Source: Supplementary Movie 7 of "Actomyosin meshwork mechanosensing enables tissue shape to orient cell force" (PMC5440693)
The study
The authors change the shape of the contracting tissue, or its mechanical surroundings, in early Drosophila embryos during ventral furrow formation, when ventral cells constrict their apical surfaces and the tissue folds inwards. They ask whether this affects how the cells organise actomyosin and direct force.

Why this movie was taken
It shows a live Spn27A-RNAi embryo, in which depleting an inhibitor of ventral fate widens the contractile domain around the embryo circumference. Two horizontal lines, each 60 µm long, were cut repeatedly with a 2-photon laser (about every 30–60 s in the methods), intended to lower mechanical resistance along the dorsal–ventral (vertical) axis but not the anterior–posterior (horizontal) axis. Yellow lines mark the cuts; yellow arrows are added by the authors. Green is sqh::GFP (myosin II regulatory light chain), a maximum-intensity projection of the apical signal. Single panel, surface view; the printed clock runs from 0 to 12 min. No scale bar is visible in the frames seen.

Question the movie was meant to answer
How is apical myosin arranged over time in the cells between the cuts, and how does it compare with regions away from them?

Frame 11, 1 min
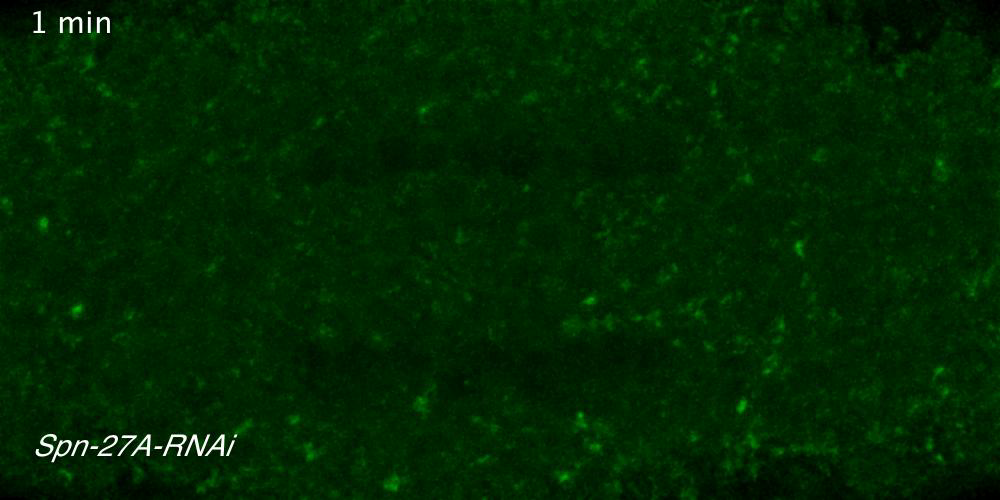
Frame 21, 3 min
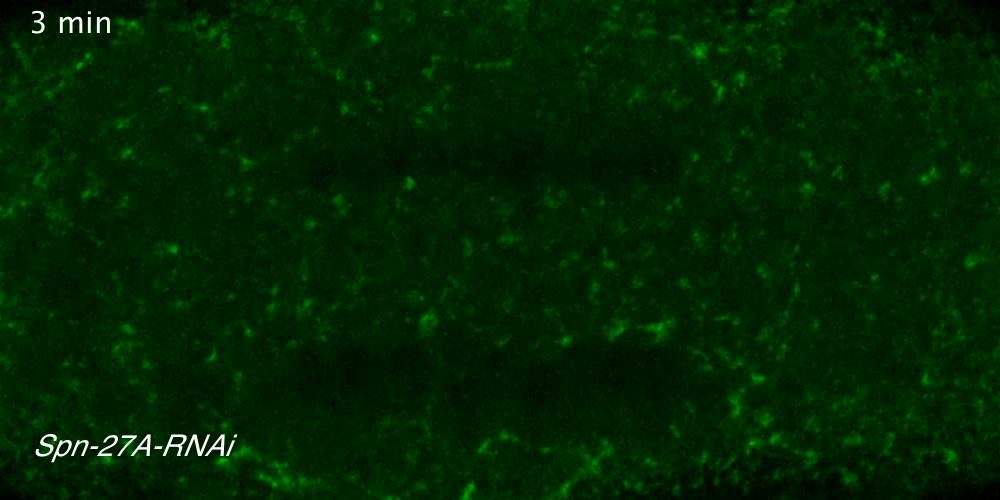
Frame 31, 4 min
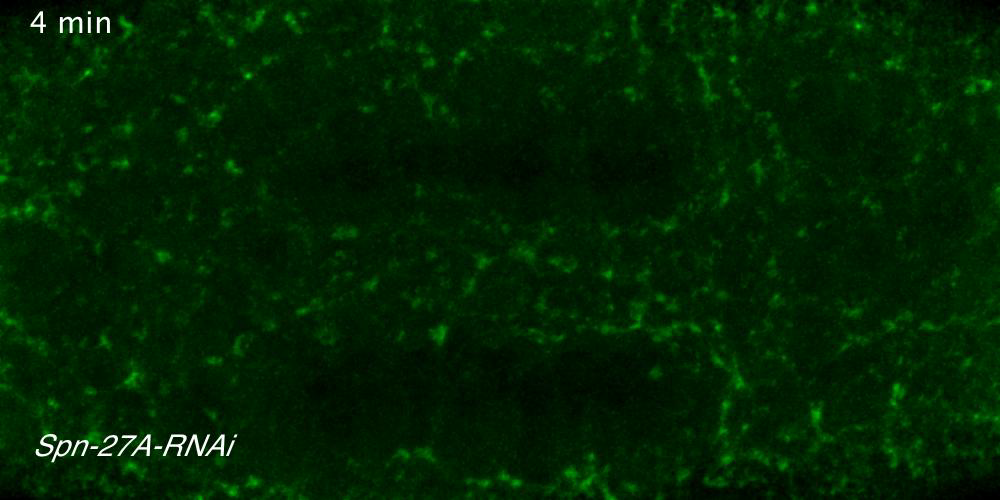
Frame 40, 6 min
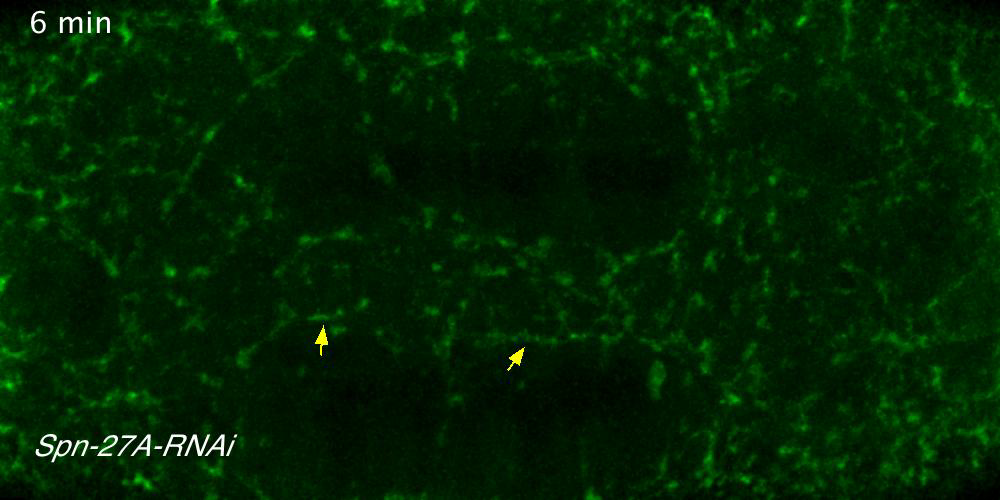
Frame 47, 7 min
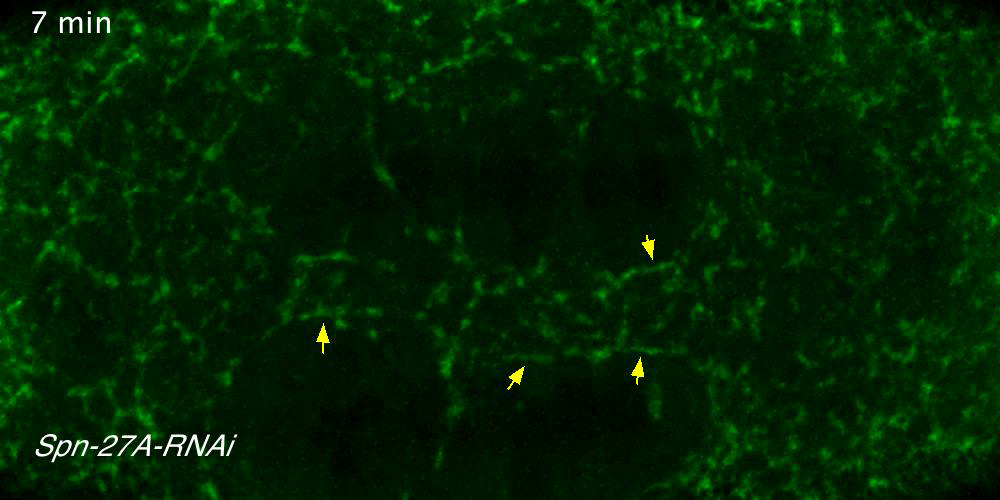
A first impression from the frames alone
A long dorsal–ventral column of myosin forms before the bands open widely, at only one end of the cuts. Frames: from about 2–4 min, clusters line up in a roughly dorsal–ventral column near one end of both cuts. By 4–6 min it extends across much of the visible height, past the level of each cut. The opposite end has no matching column at this stage. Inference: symmetrical cuts should load both ends similarly, so stress at the cut tips alone does not explain the asymmetry. Alternatives are a pre-existing anterior–posterior difference in activation, an early transverse fold such as the cephalic furrow if this is the anterior side, or a difference in anchoring. Myosin clusters were already more numerous toward that side before cutting.

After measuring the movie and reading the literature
One-sided myosin bias precedes the laser cuts
In one laser-cut fly embryo, a loose column of the motor protein myosin appears at only one end of the cuts, but that side already had more myosin before cutting, so cutting alone is unlikely to explain the one-sidedness; what makes the column is untested.

The tests that would settle cause cannot be run here: cuts moved along the anterior-posterior axis, the same embryo left uncut, and a cross-section. What follows is one embryo.

When early fly embryo cells constrict, myosin gathers into apical clusters that link across cells. In this Spn27A-RNAi embryo the contractile domain is widened and two horizontal cuts isolate a central strip. The first reader saw clusters line up dorsal-ventrally beyond one end of the cuts, before the slits opened widely.

That is there, as a loose and broken column. It peaks 5-10 µm beyond the right tips, with coverage of 9.2% at frames 16-19 and 14.4% at frames 36-39, against 4.5% and 8.6% at the left mirror position. The slits are then only 4-6 µm wide (frame 17). It is the inner-field peak in 10 of 10 groups from frame 11 to 74. Its straightness is less secure: p=0.02-0.04 with one cluster definition, 0.06-0.10 with a stricter one, and between the cuts the highest strip lies elsewhere.

The reader argued that tip stress alone cannot explain a one-sided column, and listed an earlier activation difference as an alternative. That alternative gains support. In frames 1-4, before any dark band, the right side has 3.8 times the left's coverage (2.8 times in fixed tip strips), the largest bias in the movie; it reaches parity by frames 51-54. Background brightness is nearly equal.

An uncut embryo (Movie 2) also forms DV columns, at about 4 and 7 min, although only the second survives correction for five tests. Movie 1 is equivocal and richer on its left early, so there is no general right-first rule: 1 of 2 uncut embryos. Cut Movie 6 is only suggestive.

The cuts may still matter. Before cutting, right tip and far right are alike (3.6 v 3.2%); by frames 16-19 the tip strip is twice as rich (7.8 v 4.0%). The pre-cut excess is diffuse and peaks at x=781, not 725. So seeding by early bias, and sharpening by rerouted tension, are inferences. No fold is seen at the column, but none can be excluded.

Fig. 4a appears to show this embryo and leaves the column unmarked; I found no mention in the passages read. The nearest opened paper, PMC8284804, describes tension-guided chains that bypass weakened zones. What is left as new is modest: a one-sided column with a pre-cut bias, in one embryo.

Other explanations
1. Cut-tip stress alone (about 20%). For: lies 5-10 µm beyond both tips, sharpens after cutting starts, later borders the hole; the left end later gains curved fibres and nearly equal coverage (21.6 v 22.1%, frames 71-74). Against: bias before cutting; one-sidedness early; columns in one uncut embryo.
2. Transverse fold starting there (about 10%). For: the uncut Movie 2 embryo later has a transverse cleft. Against: no fold visible at the column to frame 81. No cross-section, so not excluded. If anterior is left, as stated for Fig. 1, this is the posterior side and the cephalic furrow is unlikely; this movie is not labelled.
3. Segmental or pair-rule stripe (about 7%). For: A-P patterning is intact (Supplementary Fig. 1). Against: no marker, no periodicity measured.
4. Chance alignment, curvature or projection (about 8%). For: alignment p 0.02-0.10; dark right corners at the start. Against: persistence in 10 of 10 groups, near-equal background, side bias at 4 of 4 thresholds.

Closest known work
PMC8284804 (opened, passages) is nearest: constriction chains follow tensile-stress chains and penetrate or circumvent zones of low contractility; constricted cells wrap around a strongly inhibited zone. Left as new: a one-sided DV myosin column at the ends of cuts in a widened mesoderm, in one embryo, with a bias before cutting.
PMC5440693 (source, opened): same movie; fibres between cuts and rings elsewhere; does not report the column in the passages read.
PMC9187723 (opened, passages): laser ablation of mesoderm actomyosin; apical MyoII accumulation uniform along A-P in normal furrows, which cautions against a general A-P gradient. Genotype and cut axis differ.
PMC11321041 (opened, passages): suggests myosin activation is patterned along A-P in the Snail domain, at the anterior midgut region. Region and cause differ.
PMC7717907 (not opened; abstract only): optogenetic Rho1 activation; no column in the abstract.

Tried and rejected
Illumination or bleaching asymmetry: rejected as main cause, background within 2 grey levels. One-threshold artefact: rejected for side bias (4 of 4 thresholds), not for straight alignment. Cut position in Movie 6: colour search found no lines, so distance to tips unmeasured; its right peak (p=0.004-0.008) is confounded by the curved embryo edge, and puncta are visible at its left end too. Movie 1: peaks vary in place, p=0.004-0.52 over five groups; its frame average was streaked and not used. Green in Movies 1, 2 and 6 shows membrane outlines too, which adds noise to a check. Movie 9 (control, vertical cuts) has clusters at line ends by 2 min, supporting some cut-tip effect, but in another genotype and geometry. Movie 4 tears and starts late. Six searches found no report of this column.

